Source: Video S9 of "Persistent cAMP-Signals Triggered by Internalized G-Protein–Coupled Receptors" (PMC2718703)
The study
The authors follow cAMP with a fluorescent sensor in thyroid follicles from transgenic mice, and use thyroid-stimulating hormone (TSH) labelled with a red dye to see where the hormone and its receptor go in cultured thyroid cells.

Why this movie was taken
It tests a drug treatment. Primary mouse thyroid cells, which are very thin in culture, were preincubated with 80 µM dynasore (a membrane-permeable inhibitor of dynamin, a protein needed for coated pits to be released from the plasma membrane) for 20 min, then given 3 µg/ml TSH-Alexa594 for 20 min with dynasore still present, and quickly washed before filming. The single greyscale channel is TSH-Alexa594 fluorescence, seen by TIRF microscopy set to a high penetration depth, so that cytoplasm near the plasma membrane is also visible. One panel, 16 frames, 10 s apart. No scale bar or clock. A companion movie shows cells without inhibitor.

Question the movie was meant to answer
Where is the labelled TSH in a dynasore-treated cell, and does its distribution change over time?

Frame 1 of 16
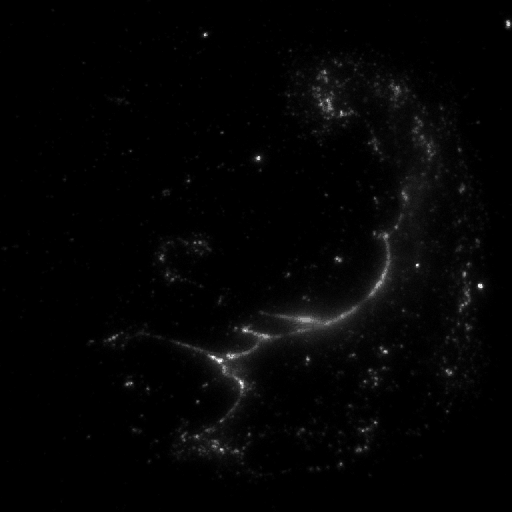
These are flattened primary thyroid cells, whose TSH receptor sits in the plasma membrane and, when it binds TSH, activates Gs and adenylyl cyclase to raise cAMP. In cells without inhibitor, receptor and hormone are normally taken up together through clathrin-coated pits, which dynamin pinches off as vesicles that feed endosomes. Dynasore blocks dynamin's GTPase, so pits should form but fail to detach. The experiment asks whether TSH bound during 20 minutes under this block stays at the surface or still gets inside.

At this first time point, much of the TSH-Alexa594 appears to be on the cell surface. It traces thin, continuous curved lines that branch and meet, probably membrane at cell borders or folds seen edge-on, where more receptor-bearing membrane lies in the light path. Elsewhere the hormone forms small clusters, many in a broad band that probably follows a thin cell margin, while large areas between carry little label. No dense cluster of labelled vesicles stands out in a central region.

The dots could be receptor held in stalled pits, a few vesicles that escaped the block, or hormone stuck to the glass. One frame cannot separate these; whether they move in the coming frames will help, since stalled pits should stay put and free vesicles should travel.

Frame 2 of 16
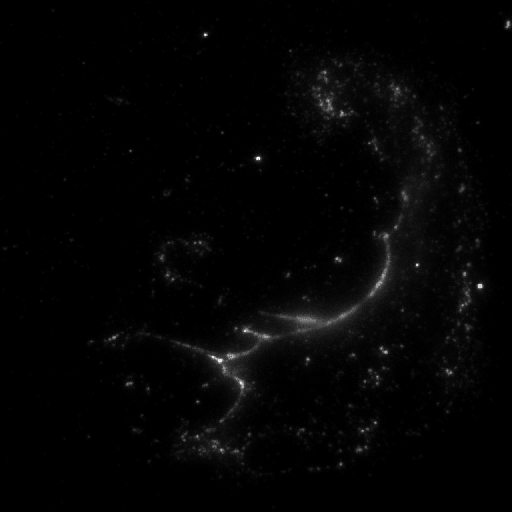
The cells hold their TSH-Alexa594 in place over these 10 s. The lines of labelled membrane keep their course and branch points, and nearly all the clusters I can match, both in the band along the probable cell margin and in the sparsely labelled areas, sit where they were. In other cells, endosomes carried by motors along microtubules often cover a micrometre or more in this time, so the stillness favours hormone-bound receptor held at the surface, probably in pits that cannot detach. It does not exclude tethered vesicles or hormone stuck to the glass, and one interval is too short to rule out slow or intermittent transport.

The membrane lines and several faint dots are slightly dimmer, with no matching gain of label elsewhere in the cells. Bleaching or a small focus change could explain that, so I would not read it as uptake or as TSH leaving its receptor.

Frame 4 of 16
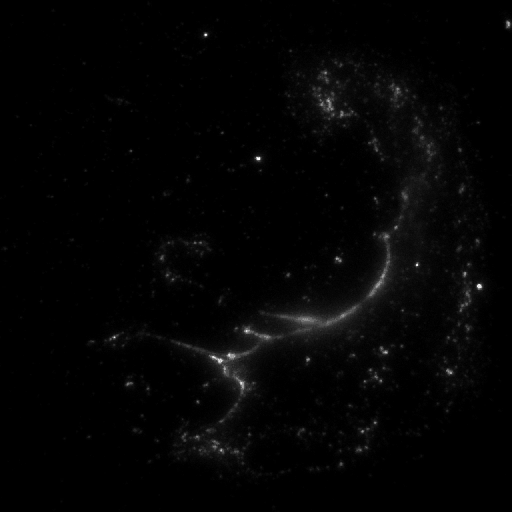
The thyroid cells keep nearly all their TSH-Alexa594 where it was. Over these 20 s, the main membrane lines hold their course, most clusters along the margin stay in register, and no labelled spot can be followed travelling inward. Half a minute without visible long-range transport strengthens the case that little hormone is entering moving endosomes, as expected if dynasore leaves pits attached.

One local exception shows that not every structure is locked. In a tight group of clusters beneath the cells, one cluster shifts by about one and a half times its own width, mostly within one 10 s interval, and then stops beside its neighbours. It could be a vesicle that escaped the block or was taken up before it was complete, or a receptor patch dragged by the cell cortex; one short step cannot tell these apart.

Stillness may mean different things in the other pools. Clusters are probably receptors confined in place, whereas evenly labelled stretches of the lines could hold receptors that diffuse freely within the membrane, since exchange along them would not show. The few very bright, isolated round spots are almost fixed and may be hormone aggregates on the glass, so their immobility says little about dynamin.

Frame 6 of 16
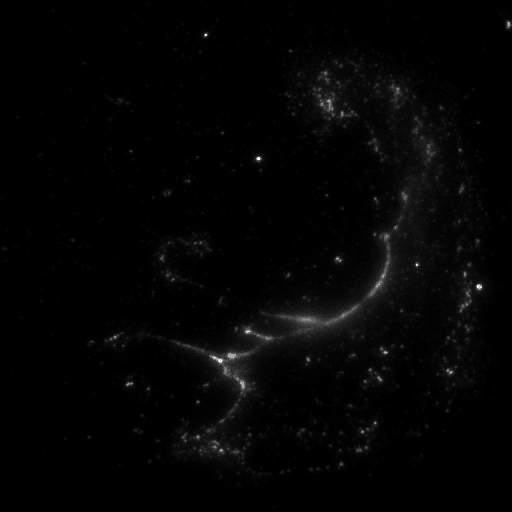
The thyroid cells still show no net uptake. After 50 s of filming, TSH-Alexa594 keeps the same overall pattern: the long membrane line holds its course, most clusters stay in place, and no spot moves steadily inward or joins a growing central pool. Short back-and-forth trips between frames could be missed, but hormone steadily gathering in endosomes should by now have begun to shift label away from the margin. This fits receptor-hormone complexes held at the surface with dynamin blocked.

Within the tight group beneath the cells, the cluster that had shifted and its neighbour now draw together until they touch. Cortical movement under a shared patch of membrane could do this, as could two vesicles docking; the light microscope cannot show whether they fuse. The short side branch is also sliding along the main line, by a little over half a spot width since filming began, so the membrane carrying the hormone is itself being slowly remodelled.

The curved membrane line is finely beaded in places. Part of its receptor may therefore sit in small clusters, perhaps stalled pits along the border membrane, alongside receptor free to diffuse. Small irregularities in the membrane fold could give the same look, and without a coat marker such as clathrin the movie cannot tell these apart.

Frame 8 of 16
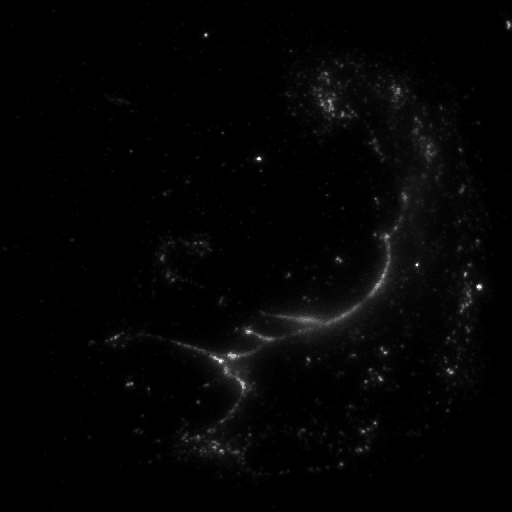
The thyroid cells still hold most of their TSH-Alexa594 in place 70 s into filming. The long curved line and most clusters keep their positions, and no labelled spot leaves the margin or moves inward. With dynamin blocked, receptor-hormone complexes probably remain in the plasma membrane, many of them perhaps in pits that cannot detach.

The membrane itself is not fixed. The junction of the short side branch has now slid along the main line by about one spot width since filming began, away from the main branch point. A cell contact being pulled along by cortical tension or a retracting fold would look like this, and it moves the attached label without any uptake. The two clusters that had drawn together now form one elongated, bright cluster that cannot be resolved into its parts.

Several clusters in the open ring-like arc are slightly dimmer where they sit, part of a slow decline, while other clusters hold or brighten. Uniform bleaching alone would not give that mixture; local changes in distance from the glass may contribute, and some hormone may be dissociating from its receptor.

The brightest beaded stretch of the curved line stays at the same place, so that unevenness probably reflects fixed clusters or membrane folds rather than cargo travelling along the border.

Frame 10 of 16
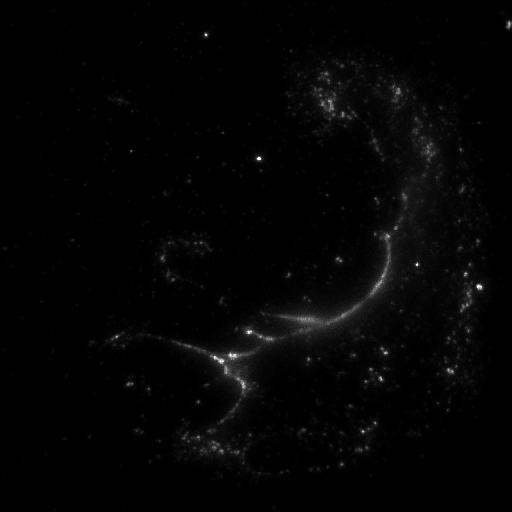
The thyroid cells continue to hold most TSH-Alexa594 at the membrane 90 s into filming, with no visible sign that the dynamin block is giving way. Most spots beneath the cells keep their positions, and no labelled spot sets off inward.

The short side branch, including the bright cluster at its tip, keeps sliding along the main line and has now moved slightly more than one spot width from where it began. The beaded chain at the far end of the network also creeps toward the main branch point. Label rides with the membrane in both places, so this is probably reshaping of contacts or folds rather than hormone traffic, and it shows that the cell cortex is still active in dynasore.

The clusters of the open ring-like arc keep their arrangement while their signal goes on declining slowly; they do not recover. Receptor-bearing structures that pinched off and left should vanish one at a time, so a gradual loss shared by the whole arc fits bleaching, slow hormone dissociation, or membrane lifting slightly from the glass better than endocytosis. The persistent layout fits receptor-hormone complexes confined at the membrane, probably in stalled pits, but tethered vesicles would look similar.

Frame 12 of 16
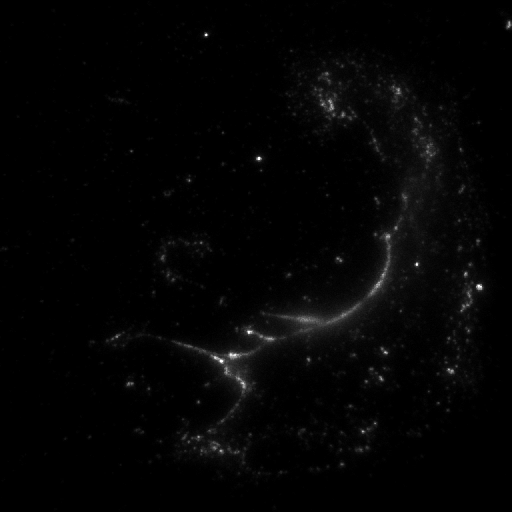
The thyroid cells still keep most TSH-Alexa594 where it was, now 110 s into filming. The pairs and small groups of clusters beneath the cells keep their spacing, and no spot leaves the margin or gathers inside. The side branch, which had been sliding along the main line, has nearly stopped in its new position, so the reshaping was limited and did not carry hormone toward the cell centre.

This persistence also bears on hormone binding. The cells were washed before filming, so dissociating TSH would have little free hormone to replace it, yet the membrane lines remain clearly labelled. Most hormone therefore probably stays bound to its receptor on this timescale, consistent with TSH's high affinity.

Receptors held at the surface could still activate Gs there. In later work on primary mouse thyroid cells, dynasore blocked TSH receptor internalisation without significantly changing the overall cAMP response, but it impaired the late PKA response (PMC5585343). Blocked uptake need not mean blocked signalling, then, although its later, intracellular part may be lost; this movie carries no cAMP readout to test that.

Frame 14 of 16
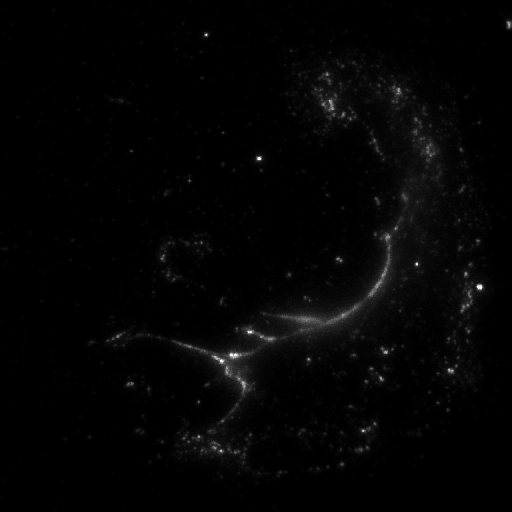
The thyroid cells still show no net uptake of TSH-Alexa594 130 s into filming. The ring-like arc and most clusters along the margin stay where they were, and no labelled spot travels inward. The beaded chain at the far end of the membrane network creeps closer to the main branch point, carrying its clusters with it. One small spot appears abruptly in this frame beside a bright pair of clusters beneath the cells. A vesicle entering the illuminated layer could do that, so a little mobile hormone may remain.

The duration is now informative. In other cells, clathrin-coated pits last about a minute, whereas flat clathrin plaques on the adherent surface last several minutes (PMC2731173). Here nearly all the brighter clusters have lasted the whole movie, which supports pits arrested before release by the dynamin block, but long-lived plaques, tethered vesicles or hormone on the glass could also persist. In the companion movie without inhibitor, filmed at the same interval, labelled spots repeatedly appear, vanish and change places, while a labelled line remains along the cell edge. That contrast favours a real effect of dynasore on hormone traffic, although it is one field against another.

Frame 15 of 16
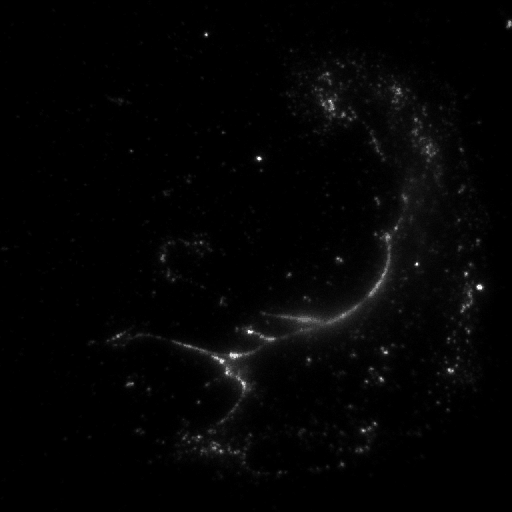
The thyroid cells show no net uptake or redistribution of TSH-Alexa594 over these 10 s, now 140 s into filming. Most clusters beneath the cells keep their spacing and no pool forms inside. The small spot that had appeared beside the bright pair is gone from its site, and a faint spot about one and a half spot widths away is brighter. The label may have moved there, probably as a small vesicle, but two spots changing independently would look the same.

The two bright clusters beside the main branch point now look like one uneven patch. Spots this close are near the limit of resolution, so I would not read this as fusion.

The wash adds a caveat. In other cells dynasore's block reverses within minutes of removal, and the background does not say whether the drug was present during filming. If it was washed out, stalled pits could eventually have begun to release, yet no wave of clusters leaves the membrane. Dynamin is therefore probably still inhibited, or recovery is slower than this movie, although immobile hormone that was never in pits would look the same.

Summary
Thyroid cells normally internalise TSH with its receptor, and dynamin releases the coated pits that carry them inward. Dynasore blocks that release. At the start (0 s), TSH-Alexa594 marked branched lines, probably membrane at cell borders or folds, and small clusters, many along a probable cell margin. Through 140 s (frame 15, the last with an image), nearly all bright clusters persisted close to their places, and no labelled spot moved steadily inward or built a central pool. Receptor-hormone complexes therefore probably stayed at the surface, some perhaps in stalled pits.

Total label hardly changed after a small drop in the first 10 s. The widened stretch of the long curved line and the ring-like arc lost about a fifth of their signal, while other membrane held or gained. That mixture does not look like uniform bleaching; changing distance from the glass or some hormone loss may contribute.

A few things moved. The side-branch junction slid along the main line by slightly more than one spot width, mostly by 90 s, and one end of the network crept toward the main branch point. Two clusters in a tight group drew together between about 10 and 70 s, and one small spot appeared at 130 s. The membrane was remodelling slowly and a little label was locally mobile, without net transport.

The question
In this dynasore-treated field, labelled TSH lies mainly along membrane lines and in small clusters, many near the probable cell margin. Its distribution is largely stable: of about 100 bright clusters followed, none vanished and no lasting new one arose, and about nine in ten of the spots tracked from the start could be followed to the end.

The companion without inhibitor behaves differently. Over the same 140 s, about one in eight of its bright clusters vanished, a similar number arose, and many more came and went between frames. The sucrose-treated companion, which tests another block of uptake, was nearly as static as this one. The comparison supports an effect of dynasore on hormone traffic, though many control spots persisted too, and each movie shows one field.

The movie therefore shows clearly that no large redistribution occurs during filming. It supports, but does not prove, retention in the plasma membrane, because the deep illumination includes nearby cytoplasm and there is no membrane or coat marker. Tethered vesicles or hormone on glass could also stay still.

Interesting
1. The branched membrane lines reshape slightly: the side-branch junction slides from the first half-minute and nearly stops after about 90 s, while one end of the network keeps creeping. This could be sliding of a cell contact or retraction of a fold. I am fairly confident of the shift, less of its cause. A membrane dye with a junction marker, with and without dynasore, would test it.

2. Two neighbouring clusters join into one elongated bright cluster, after one of them makes a step within 10 s. They could be escaped vesicles, or surface patches moved by the cortex. The movement is clear; whether they fuse is not. Faster imaging with clathrin and an endosome marker, and a brief acid wash to strip surface hormone, would tell them apart.

3. Clusters form a persistent ring-like arc and dense marginal patches, leaving large areas sparse. Receptors or pits may gather at particular membrane sites, or the membrane may simply lie closer to the glass there. The pattern is clear; its meaning is uncertain. Co-imaging receptor, clathrin and an even membrane marker, with excess unlabelled TSH as a binding control, would separate these.

4. The lines are partly beaded, suggesting that border membrane may hold both confined and mobile receptor. This is tentative, since folds could look beaded. Photobleaching part of a line, and separately a cluster, would show whether labelled receptor exchanges, with single-molecule tracking as a check.

